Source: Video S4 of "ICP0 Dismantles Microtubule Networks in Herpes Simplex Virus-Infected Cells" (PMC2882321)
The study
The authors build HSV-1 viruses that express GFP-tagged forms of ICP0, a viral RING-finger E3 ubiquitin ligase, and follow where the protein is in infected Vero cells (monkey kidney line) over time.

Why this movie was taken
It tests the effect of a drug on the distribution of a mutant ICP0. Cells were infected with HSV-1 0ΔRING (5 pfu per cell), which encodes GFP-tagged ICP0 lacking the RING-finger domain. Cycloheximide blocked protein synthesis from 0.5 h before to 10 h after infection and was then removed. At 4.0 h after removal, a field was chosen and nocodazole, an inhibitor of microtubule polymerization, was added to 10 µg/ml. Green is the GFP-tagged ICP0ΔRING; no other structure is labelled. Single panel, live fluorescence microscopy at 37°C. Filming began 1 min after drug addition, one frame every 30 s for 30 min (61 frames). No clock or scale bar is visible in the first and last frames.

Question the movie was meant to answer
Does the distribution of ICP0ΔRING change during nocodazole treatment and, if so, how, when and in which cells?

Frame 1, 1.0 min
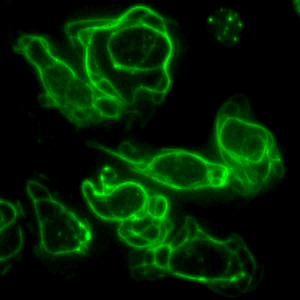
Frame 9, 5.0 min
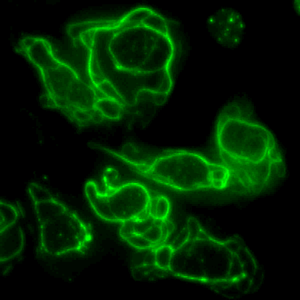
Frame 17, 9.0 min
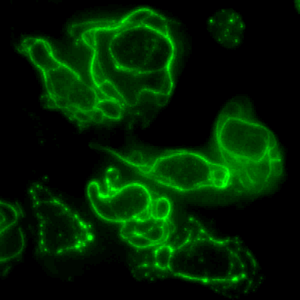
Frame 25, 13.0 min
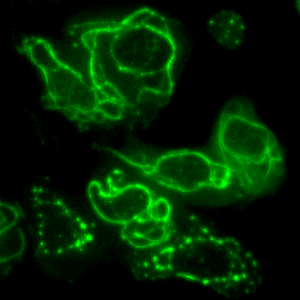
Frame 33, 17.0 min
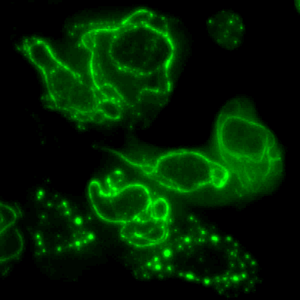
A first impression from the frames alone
Each cell converts on its own clock, with no spatial wave between neighbours. The triangular cell is mostly dots by 9 min and the lower-right cell by about 14 min, yet the central cell lying between them is still largely filamentous at 21 min. The large upper cell converts from about 19 to 29 min, and the spindle and left-edge cells keep most strands at 31 min. All received the same drug, and the order does not follow position. Inference: a cell-wide state, such as microtubule acetylation, drug efflux, infection stage or the amount of bound ICP0ΔRING, sets the delay. The triangular and lower-right cells already had bright bodies on their strands at 1 min, so a pre-beaded state may predict an early response, although the slow central cell's patchy hook is an exception.

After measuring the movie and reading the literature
Neighbouring cells lose strands at different times
In one field, nine neighbouring cell regions given the same microtubule-dissolving drug turned their viral-protein strands into dots at different times (six between about 7 and 27 minutes, three not within 31), and one region with thin strands did not fit the authors' rule that thicker strands last longer.

What could not be tested comes first. No second nocodazole movie exists, microtubules are not labelled, and true bundle thickness, drug level, acetylation and infection stage are unmeasured. Everything below concerns nine regions in one field.

Nocodazole stops microtubules from polymerizing, and ICP0ΔRING strands, which lie on microtubule bundles in fixed cells (Fig. 6), break into dots. Six of nine regions do so, at about 7, 8, 15, 18, 19.5 and 27 min; three do not by 31 min. The order holds at four filter settings, and the untreated movie stays flat. Each cell keeps most of its fluorescence, so bleaching and focus are poor explanations. The first reader's observation stands.

No planar or radial front orders the regions, though nine can exclude only a strong one. Strand points a short distance apart agree better inside a region than across a border. Two touching pairs share similar timing, so related cells may share a state.

The paper reports the variable timing and says it varied in proportion to bundle thickness. Thickness has support here: brighter strands within a cell are slightly later; thin loops in the late cells S and R fade first; and in Fig. 7B the thick-ringed cell is last of four. Yet across 200 strand points, region identity explains 45% of onset rank and width about 1%. Arbitrary spatial divisions explain 23% on average and seldom over 31%, so the cell effect is real but smaller than the raw figure suggests.

The clearest exception is the left-edge region. Its strands look as thin as those of the triangular cell beside it, but 2 of 10 points convert, against 17 of 20. This is one region, cut by the frame. Without it, width correlates with onset across the other eight (rho 0.66, p 0.078), so thickness could still explain much of the difference between cells. Width is also near the blur limit, which hides real effects.

The suggestion that early beading predicts early response is not supported across regions, and starting fluorescence gives no significant link. Efflux is weakened for S and R, since their thin loops respond, but is open for the left-edge region.

Nocodazole-resistant microtubules are well known (PMC2749942). What remains new is small: per-cell timing, and a hint that thickness alone is not enough. A live tubulin label, measured thickness and many cells would decide.

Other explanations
1. Bundle thickness (the authors' account). For: 8 of 9 regions trend with width once L is set aside (rho 0.66, p 0.078); small within-cell effect of GFP mass; thin loops in S and R fade first; the thick-ringed cell is last of 4 in Fig. 7B. Against: L; point-level width explains 1-2%; R has medium width and low mass (6.5 px, 175) yet is late. Sufficient alone: 0.35. 
2. Drug exposure or efflux. For: L shows little response, and cytosolic dose was not measured. Against: S and R lose some thin loops by 9-31 min, so some drug effect reached them; no gradient. 0.2, mainly for L. 
3. Infection stage or ICP0ΔRING amount. Total GFP rho 0.16 (p 0.69), strand brightness 0.45 (p 0.22), diffuse GFP 0.28 (p 0.47), n = 9: no support, not excluded. 0.2. 
4. Lineage: late S/R and intermediate U/UL are touching pairs. Cannot be tested; would be one form of a cell-wide cause. 
5. Drug front. 0.05. 
6. Focus, bleaching, compression. Below 0.03. 
Rivals overlap, so the numbers do not sum to one.

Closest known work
PMC2882321 (opened; source, nearest): the same movie and the same variable timing, credited to bundle thickness. Left as new: a per-cell timing table for 9 regions, a no-front test, and one thin-stranded region that does not fit the thickness rule. 
PMC2749942 (opened in part): stable microtubules are defined by nocodazole resistance and coexist with dynamic ones in a cell; differs, not timing between cells and no virus. 
PMC5067677 (opened in part): acetylation after nocodazole washout; no cell-to-cell delay. 
PMC3948737, PMC9039348 (abstracts only): MAPs that protect microtubules from nocodazole. PMC13308056 (abstract only): condensates bundle microtubules. 
Ten searches of titles and abstracts found no per-cell timing of nocodazole response in herpesvirus-infected cells; that is a limit of the search, not proof of absence.

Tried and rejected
Line-pixel counts, a compact-component score and an absolute 0.5 threshold missed visible conversions and were dropped with their statistics. Dim-area ridge energy was ambiguous. Predictors with no significant link to onset at n = 9: starting GFP, strand brightness, diffuse GFP, pre-beading, position; width and mass. My first draft said no L strand points convert; that held for 5 mass-matched points, but 2 of all 10 cross the threshold, and it is corrected. Pixel size is unknown.

